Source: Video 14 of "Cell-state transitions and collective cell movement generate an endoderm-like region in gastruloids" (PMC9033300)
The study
The authors grow 3D aggregates of mouse embryonic stem cells (gastruloids) in Activin and FGF, with a pulse of the Wnt agonist Chiron from 48 to 72 h after plating in the standard protocol, and study how germ-layer territories, especially endoderm, arise. They follow E-cadherin, T-Brachyury (T-Bra), aggregate shape and cell movements.

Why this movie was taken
It is one of the two-photon time-lapses used to examine tissue movement. Both panels show the same live aggregate near its midplane. Left: sulforhodamine B (SRB), a dye in the medium marking extracellular space and cell contours; the medium is bright, and dead cells and small spots, probably vesicles, are much brighter than contours. Right: T-Bra-GFP, a reporter of T-Bra expression. Both are in false colour. The printed clock runs from 90.0 to 105.0 h; frames are 2 to 4 min apart. Scale bar 100 µm. The paper says time-lapses were registered to remove rotation and drift. That this aggregate had the Chiron pulse is assumed from the protocol.

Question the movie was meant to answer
How do cells move, and how do aggregate shape and the T-Bra signal change, if at all, over this period?

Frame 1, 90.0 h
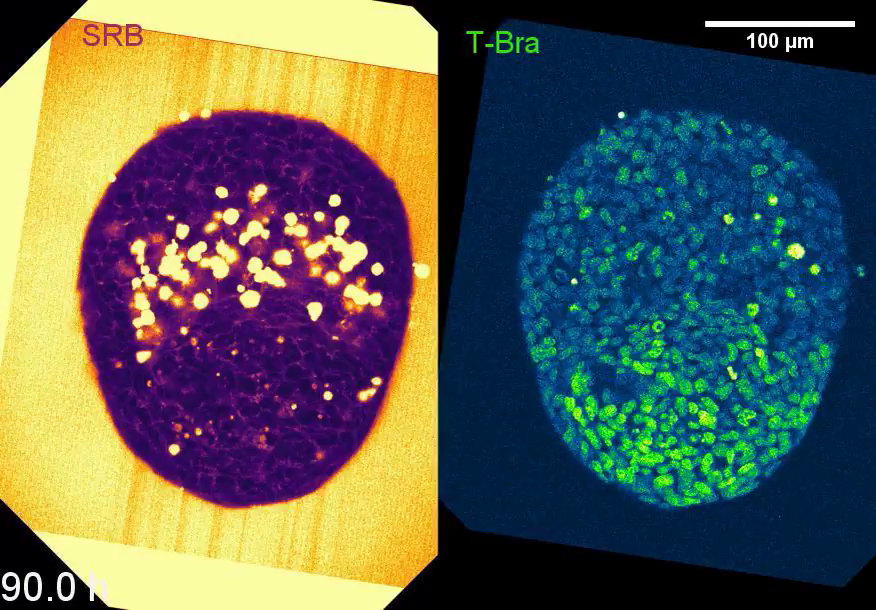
A gastruloid is a ball of mouse embryonic stem cells that, without extraembryonic tissue, breaks its own symmetry and sorts into germ-layer territories. In related gastruloids, a Chiron pulse (assumed here) activates Wnt/β-catenin signalling and induces T-Bra widely. Expression then becomes restricted to one pole, the posterior-like end, from which the aggregate usually elongates. T-Bra marks primitive-streak-like and nascent mesodermal cells, which in embryos often remodel E-cadherin contacts and become more motile. The movie asks whether cell movement accompanies reshaping and T-Bra patterning.

At 90 h, 18 h after the pulse would have ended, the aggregate is already polarised. Nuclei with strong T-Bra-GFP crowd one end, while most others are dim, with scattered brighter ones. The boundary is graded, and the reporter may lag behind the gene because GFP persists. The T-Bra-rich end is slightly narrower, making an ovoid of roughly 220 by 265 µm, so elongation is only modest. Cells are tightly packed, since SRB outlines only thin gaps between them. Strongly SRB-filled bodies, mostly dead cells, form an arched band inside the T-Bra-low half, bordering the T-Bra-rich territory. They may have died there or been carried there by tissue flow; one frame cannot tell.

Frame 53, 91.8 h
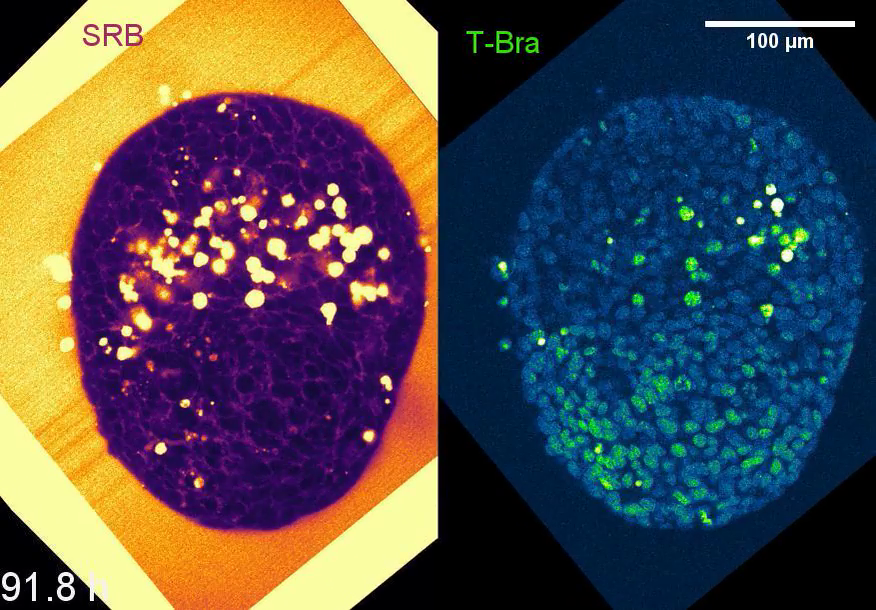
Over these 1.8 h the gastruloid keeps its axis and enlarges at both ends, without clear posterior outgrowth. Its midplane grows from about 225 by 265 to 240 by 295 µm. Growth and division probably contribute, but so large an increase may also need swelling, flattening or a different optical section.

Living cells stream inside the T-Bra-rich half. Along one flank, nuclei and SRB contours together move toward the pole at roughly 10 to 17 µm/h, while cells on the opposite flank drift capward more slowly, so this half turns relative to the dead-cell band like a slow swirl. One dead body on the flank is carried about 25 µm poleward, although its neighbour nearer the surface lags. The band shifts less than 10 µm, so it lies largely outside this flow.

T-Bra-GFP dims throughout, most sharply within the first 20 min, and by a similar fraction, about 40% of the displayed signal, at the T-Bra-rich pole and in the T-Bra-low cap. Loss this fast and this even favours bleaching or an optical change over the gene switching off. The pole survives, brightest on one flank. The brightest spots in the T-Bra-low half mostly coincide with SRB-filled bodies, so they are probably dead cells, not T-Bra-expressing ones.

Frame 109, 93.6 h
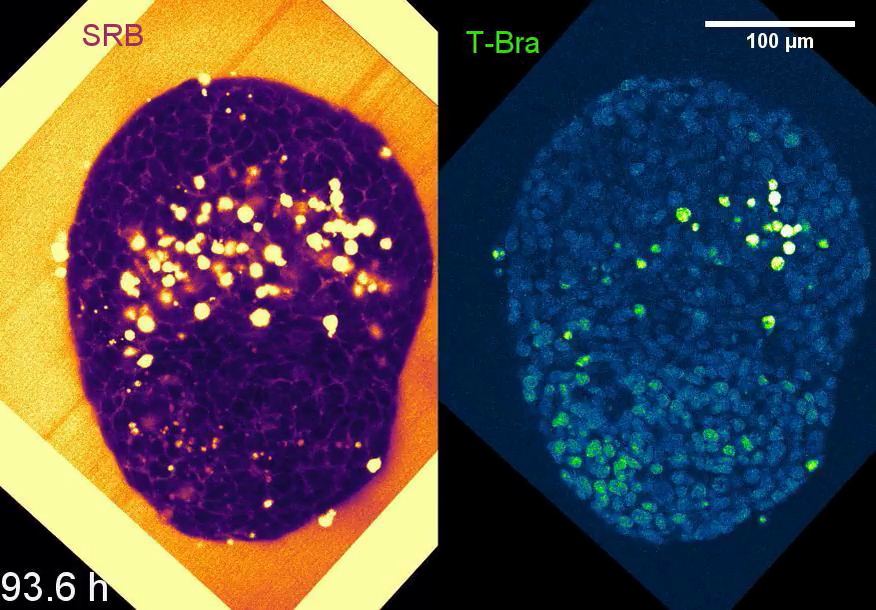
The gastruloid lengthens, but the T-Bra-rich end is not yet driving it. The midplane grows to roughly 250 by 315 µm, while the distance from the dead-cell band to the T-Bra pole hardly changes. The added length lies within the band and the T-Bra-low cap: the band's pole-facing edge shifts about 10 µm toward the T-Bra pole as its far side stays put.

Cells in the T-Bra-rich half nevertheless keep streaming, obliquely toward one flank and the pole at about 10 to 14 µm/h, while the T-Bra-low half moves at only about 3 µm/h. Single nuclei deep in the tissue travel roughly 15 to 35 µm, and a dead body on that flank is carried about 20 µm, so the flow involves the interior and not only the surface. A shallow waist forms on this flank near the T-Bra boundary, perhaps because incoming tissue bulges it or because the two territories differ in tension or adhesion.

T-Bra-GFP keeps fading, surviving best in nuclei on the opposite flank. The SRB-filled bodies stay bright in the same channel, which makes a general optical loss less likely. Bleaching or real decline, uneven between cells, both remain possible.

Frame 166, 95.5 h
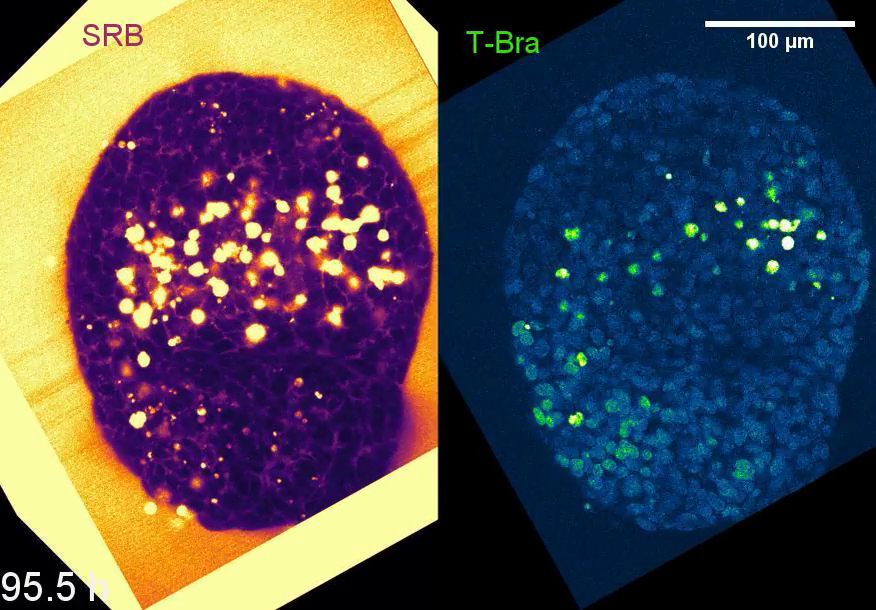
The gastruloid stops enlarging and instead begins to divide into two lobes, as the waist on one flank sharpens from a shallow bend into a notch near the T-Bra boundary, about 8 to 12 µm deep. Its length stays near 310 µm. Below the notch the T-Bra-rich lobe becomes rounder, shortening slightly along the axis as it widens, and the band's central leading dead body settles about 10 µm poleward. This resembles two tissues rounding up against each other, probably through differences in tension or adhesion, more than tail-like elongation. SRB contours just poleward of the band run across the axis, as if cells there were flattened.

The internal streaming weakens to roughly 5 to 7 µm/h, but cells of the T-Bra-rich lobe still move toward the notched flank, as expected if the inflow helps it to bulge. The dead body on that flank barely moves until 94.8 h, then is no longer seen. The notch is clearest after 95.2 h, yet it deepens gradually, so a changed section alone is unlikely to produce it.

T-Bra-GFP fades further but persists in a patch of nuclei on the opposite flank; some brighter spots there coincide with SRB-filled bodies and should be discounted.

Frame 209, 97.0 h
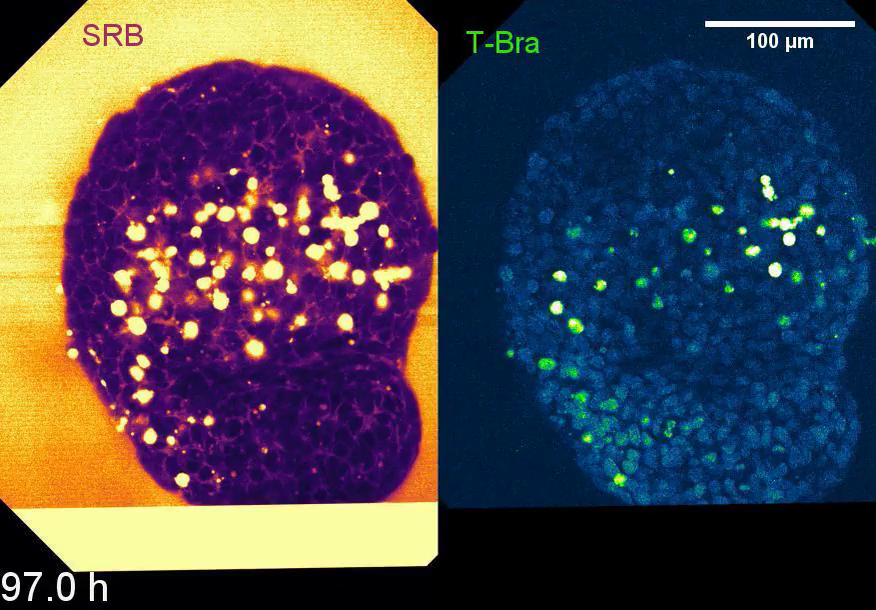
The gastruloid is separating more clearly into two lobes, and the notch now looks like a real fold. It persists on the same flank from 95.5 h through several changes of orientation, deepening from about 12 to 17 µm. Cells inside the T-Bra-side lobe stream toward the notched flank at roughly 6 to 8 µm/h, so the lobe broadens on that side and finally overhangs the fold by about 10 µm. The opposite flank stays smooth, so the separation is one-sided. Much of the final sharpening comes between 96.7 and 97.0 h, together with a rotation, so a new optical section probably exaggerates its speed.

SRB contours show flattened cells arching between the lobes and curving into the notch. This fits a tense or poorly mixing tissue boundary, though compression by the broadening lobe could flatten them too. The dead-cell band mostly holds its place; its leading central body creeps about 10 µm poleward, mainly before 96.5 h, and no dead-cell stream crosses the boundary.

T-Bra-GFP remains in a few nuclei on the smooth flank, where the brightest spots are SRB-filled bodies. The bulging side is dim, so current signal does not map the whole lobe. The pole now lies partly outside the field, so elongation cannot be measured.

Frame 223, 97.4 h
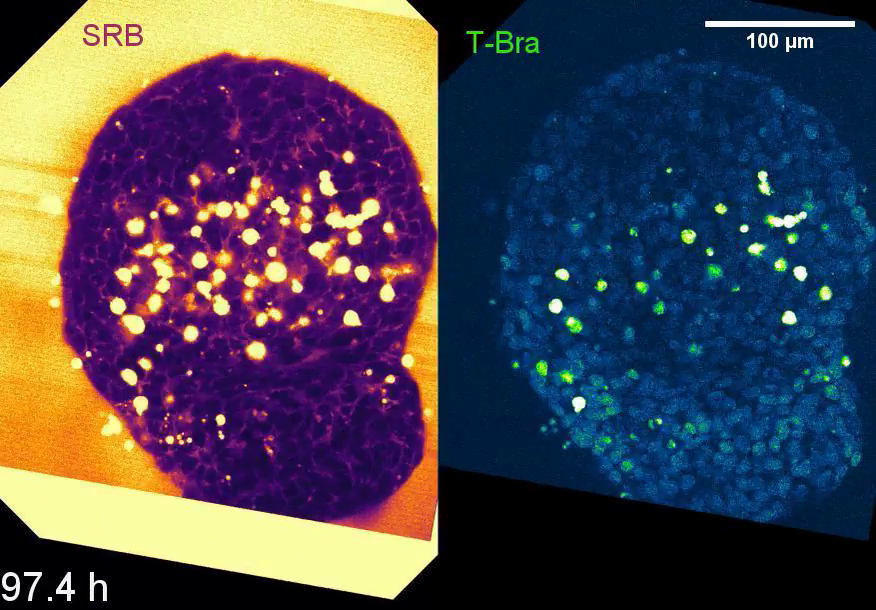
The gastruloid keeps its two-lobed form in these 0.4 h; the fold deepens only from about 17 to 20 µm, within what a changed section could give, and there is no clear elongation. The notch persists through more changes of orientation, strengthening the case for a real fold. SRB contours still show flattened cells curving into it. Much of the T-Bra-side margin is back in view, and the visible axial length, about 315 µm, is close to the earlier 310 µm. The band's central leading dead body stays put, consistent with a slow-moving core.

Change is concentrated on the flank opposite the notch. Dead bodies lying within its edge at 97.3 h are replaced at 97.4 h by a clump just outside the tissue. The aggregate may be shedding debris, but bodies here come and go between frames, so a shifted section is equally plausible.

The patch of T-Bra-GFP-positive nuclei on this flank survives to 97.3 h, then looks weaker as the section changes, too abruptly to read as gene shutdown. On average the T-Bra-side lobe remains brighter than the cap, so the polarity outlasts the fading. The brightest remaining spot there is an SRB-filled body.

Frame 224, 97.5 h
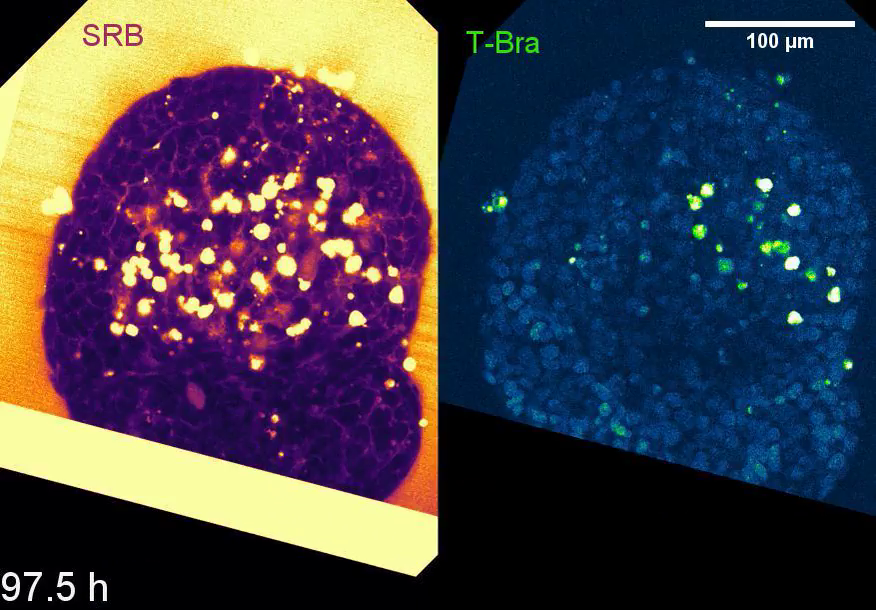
The gastruloid most likely tilts in these few minutes, or the imaging plane jumps, bringing a different slice of tissue into the midplane rather than remodelling. Opposite the notch, the T-Bra-side flank lies up to about 35 µm farther out and the dead bodies within it are replaced by intact, tightly contoured cells, far too much for growth or migration in this time. Several dead bodies near the notch keep almost the same positions, as if the aggregate pivoted around that flank.

The new slice still helps: the dead-cell band and notch both persist, so neither belongs to a single plane. The dead cells sit inside a largely clear living rim on the flank opposite the notch. The T-Bra-side lobe looks less undercut, confirming that the fold's apparent depth depends on the section.

The T-Bra-GFP patch opposite the notch gives way to dim nuclei, so its loss cannot be read as gene shutdown. A cell-sized, moderately SRB-filled body appears in the T-Bra-side lobe, perhaps a cell with a leaky membrane or a small fluid space.

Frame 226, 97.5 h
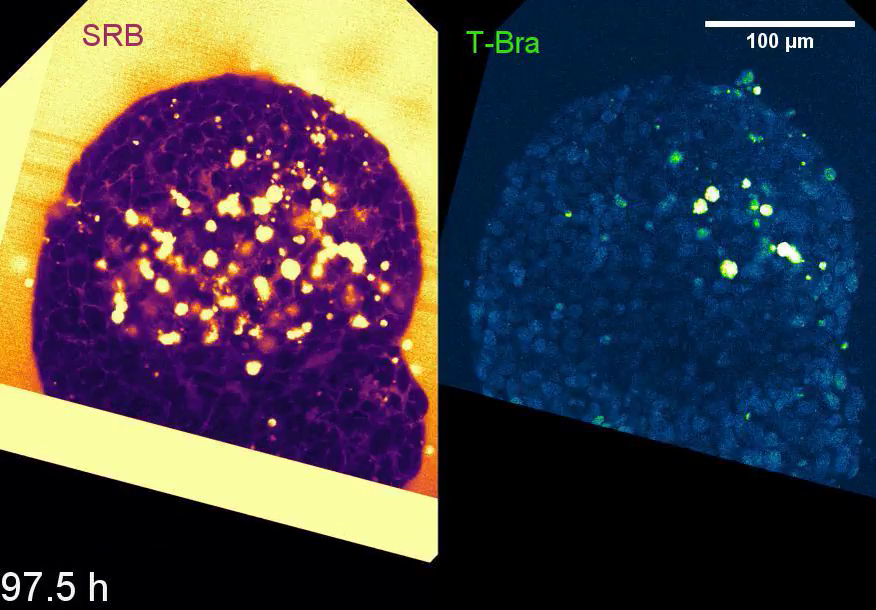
The gastruloid most likely tilts or shifts again in these few minutes, putting yet another slice in the midplane rather than reshaping. Several interior dead bodies, including the band's central leading one, stay within about 10 µm, while many neighbours change pattern or vanish and the opposite flank's edge lies roughly 5 to 10 µm farther out. The cell-sized SRB-filled body in the T-Bra-side lobe is also gone, too briefly seen to tell a leaky cell from a fluid space.

The fold persists and looks deeper in this slice. Just inward of it, a diffuse, moderately SRB-filled streak runs obliquely near the band, perhaps extracellular space along the lobe boundary or a flattened leaky cell.

T-Bra-GFP nuclei look dimmer and no strong patch returns. One large, recognisable dead body goes from faint to very bright in this channel, which suggests section depth and bleed-through, not expression, set these spots.

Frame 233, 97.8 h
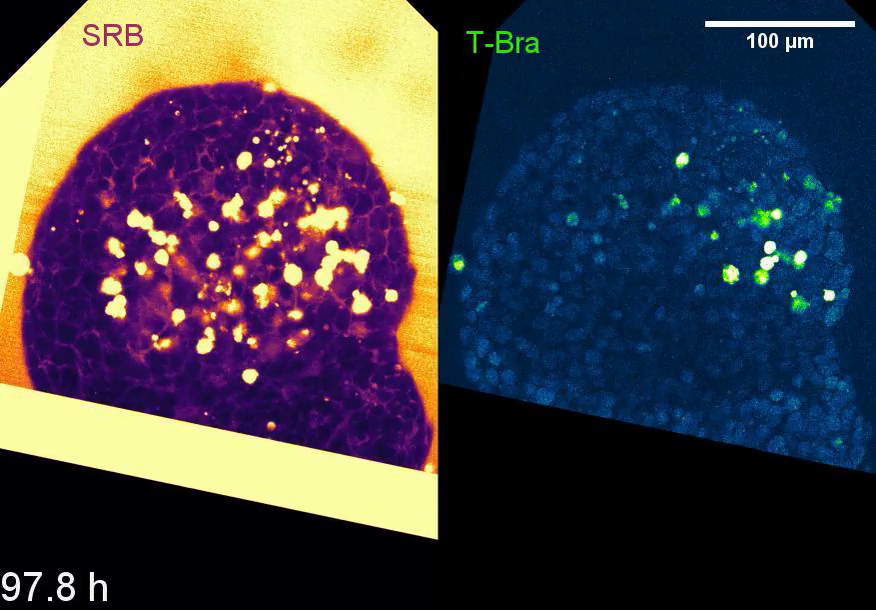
The gastruloid probably drifts slowly through the imaging plane again, with little cell movement. Dead bodies across the core stay within about 5 µm, including the band's central leading one, while others sharpen or fade in place as if their depth were changing. The flank opposite the notch moves out by about 7 µm and the T-Bra-low cap retracts by a similar amount, too little to separate reshaping from tilt.

The fold persists but opens from a sharp, overhung notch into a broad concavity, mostly by 97.6 h. Relaxing tension at the lobe boundary could do this, but a shallower slice is likelier because the oblique SRB-filled streak fades over the same minutes. That streak must be thin or local, so it says little about the boundary as a whole.

Living nuclei remain dim for T-Bra-GFP, apart from a few on the flank opposite the notch that brighten briefly around 97.6 h. An SRB-filled body outside the tissue becomes bright in this channel, strengthening the case that such spots are bleed-through or autofluorescence.

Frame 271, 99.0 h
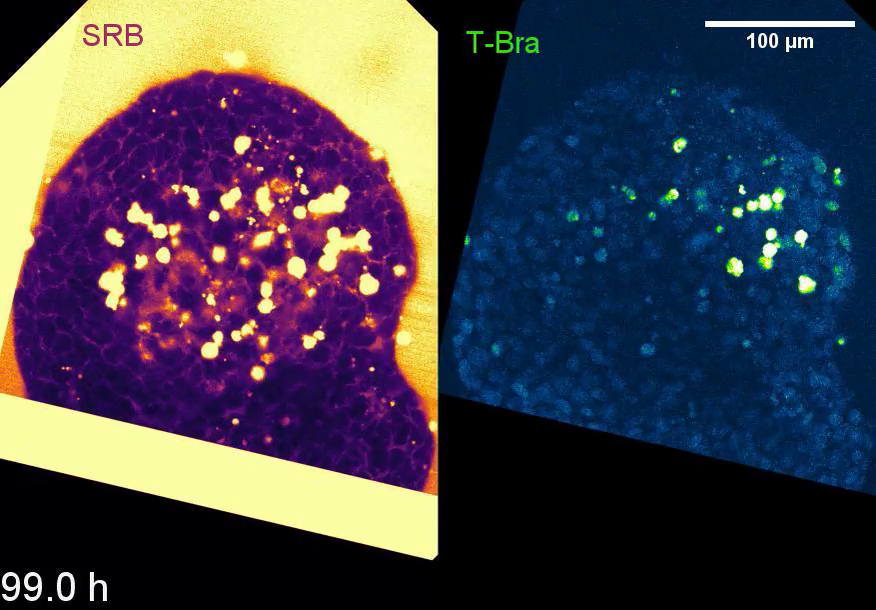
The gastruloid keeps its two-lobed form and begins to stretch along its axis, with little cell mixing. The T-Bra-low tissue moves capward at about 5 to 10 µm/h, fastest along the notched flank, and the cap's edge advances by roughly 7 µm, while the part of the T-Bra-side lobe still in view drifts poleward at a few µm/h. Dead bodies near the notch accordingly shift 10 to nearly 20 µm toward the cap, and the dead-cell mass lengthens by nearly 10 µm along the axis. A rigid turn could not pull the lobes apart like this, although slow drift of the section may contribute.

The fold persists, somewhat more defined than at 97.8 h at about 23 µm deep, with shed debris resting in it. Inward of it, an oblique SRB-filled streak reappears briefly around 98.3 to 98.5 h, so this boundary probably does hold thin flattened cells or gaps that slip through the section.

Living nuclei stay dim for T-Bra-GFP. Uniform bleed-through cannot explain the bright spots, because some strongly SRB-filled dead bodies opposite the notch are nearly dark in this channel. Autofluorescence or GFP trapped in dying cells is likelier, though depth and display saturation may contribute.

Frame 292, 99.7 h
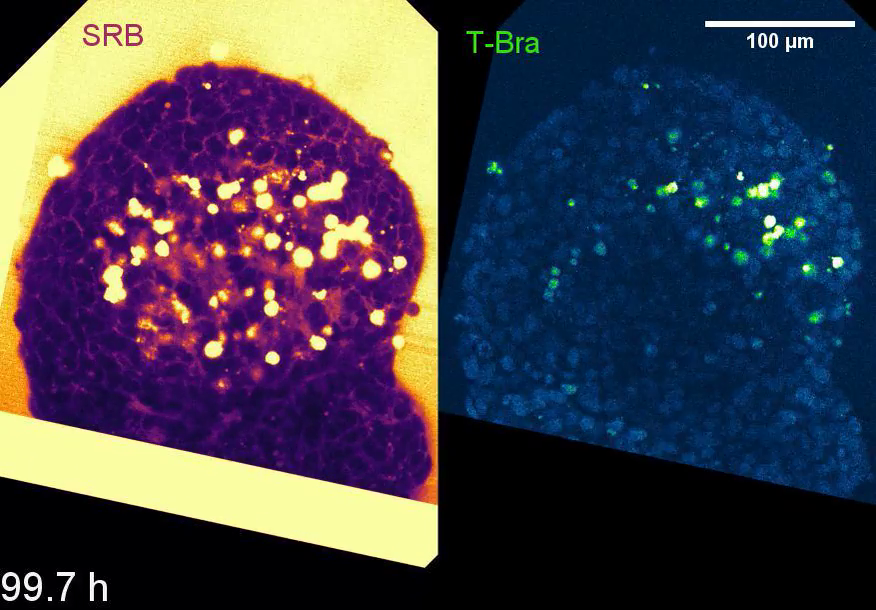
The gastruloid keeps its two lobes and dead-cell core with little cell mixing, and goes on stretching: the T-Bra-low tissue moves capward at about 6 µm/h, faster along the notched flank, the visible T-Bra-side tissue moves poleward at a similar speed, and the cap advances about 6 µm. The fold deepens slightly, to about 26 µm. The T-Bra-low lobe also bulges about 5 µm farther beside the notch, as continued rounding would produce, though a slow depth drift could do the same.

The band's central leading dead body seems to jump about 14 µm toward the notched flank, but it fades in place while a neighbour sharpens beside it, so nothing migrated. Dead bodies that swap in and out of the section like this are poor markers of slow creep. Most others shift by 10 µm or less.

From about 99.3 h, rounded SRB-excluding bodies protrude from the surface on the cap and beside the notch. Excluding the dye suggests intact membranes: perhaps loosening cells, cells rounded for division, or blebs.

Living nuclei stay dim for T-Bra-GFP. The spots brightening opposite the notch match an SRB-filled clump that was nearly dark before, while other dead bodies dim without losing SRB. This favours section depth over expression, though changing autofluorescence is possible.

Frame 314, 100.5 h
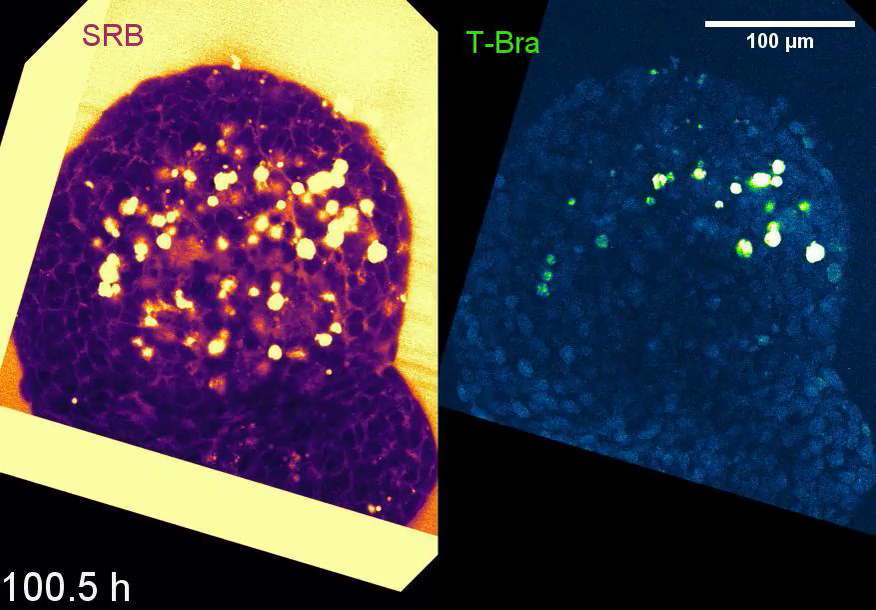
The gastruloid remains two-lobed with little cell mixing, but its fold changes from an undercut groove into a more open corner, while staying about 25 µm deep. The T-Bra-low flank beside it retreats by roughly 10 µm, while the T-Bra-side lobe stays prominent. This reverses the earlier bulging, so continued rounding of that lobe is not supported; a changed section or shifting tension could explain both. Near the fold, SRB contours inside the T-Bra-side lobe become clearer and converge on the corner, fitting a persistent tissue boundary.

The T-Bra-low tissue keeps moving capward, at up to about 13 µm/h along the notched flank but only a few µm/h opposite it. SRB now also spreads between intact cells of the notched flank and core, the first sign of a looser texture. Two dead bodies on the notched flank vanish by 100.0 h, along with the SRB-excluding surface bodies. They may have detached or left the section.

Small SRB-filled spots accumulate in the T-Bra-side lobe, probably vesicles carrying internalised dye, although debris is possible.

Living nuclei stay dim for T-Bra-GFP, slightly clearer in the T-Bra-side lobe than in the core. One dead body near the notched flank brightens strongly without much SRB change, again consistent with depth or autofluorescence rather than renewed expression.

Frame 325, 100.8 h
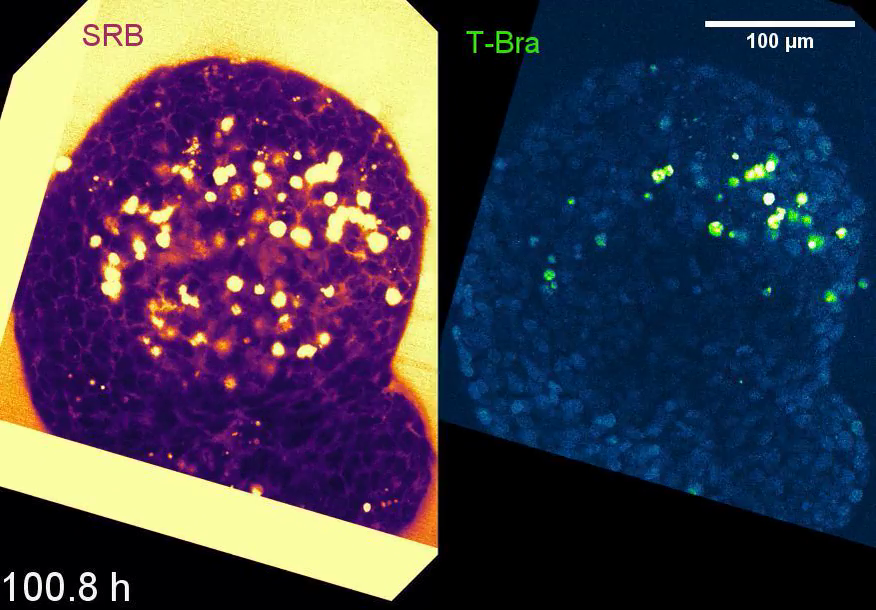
The gastruloid refolds at the lobe boundary, reversing the opening seen just before. The T-Bra-low flank bulges back out by roughly 10 µm, and the corner becomes a sharper, overhung notch. SRB contours of flattened cells still converge on it. A tense boundary could deepen this way, but reversal within half an hour, with the largest step around 100.8 h as many dead bodies change together, points mainly to a shifted section through a persistent fold.

Most core dead bodies move less than 10 µm, so cell mixing remains low. Dead bodies reappear just inside the notched flank, which makes loss from the section likelier than detachment for the two that vanished by 100.0 h.

Small SRB-filled spots in the T-Bra-side lobe come and go within minutes, including a new cluster opposite the notch, as mobile vesicles crossing the section probably would.

Living nuclei stay dim for T-Bra-GFP. The brightest dead body on the notched flank dims abruptly while remaining SRB-filled, so this is not a change in T-Bra expression.

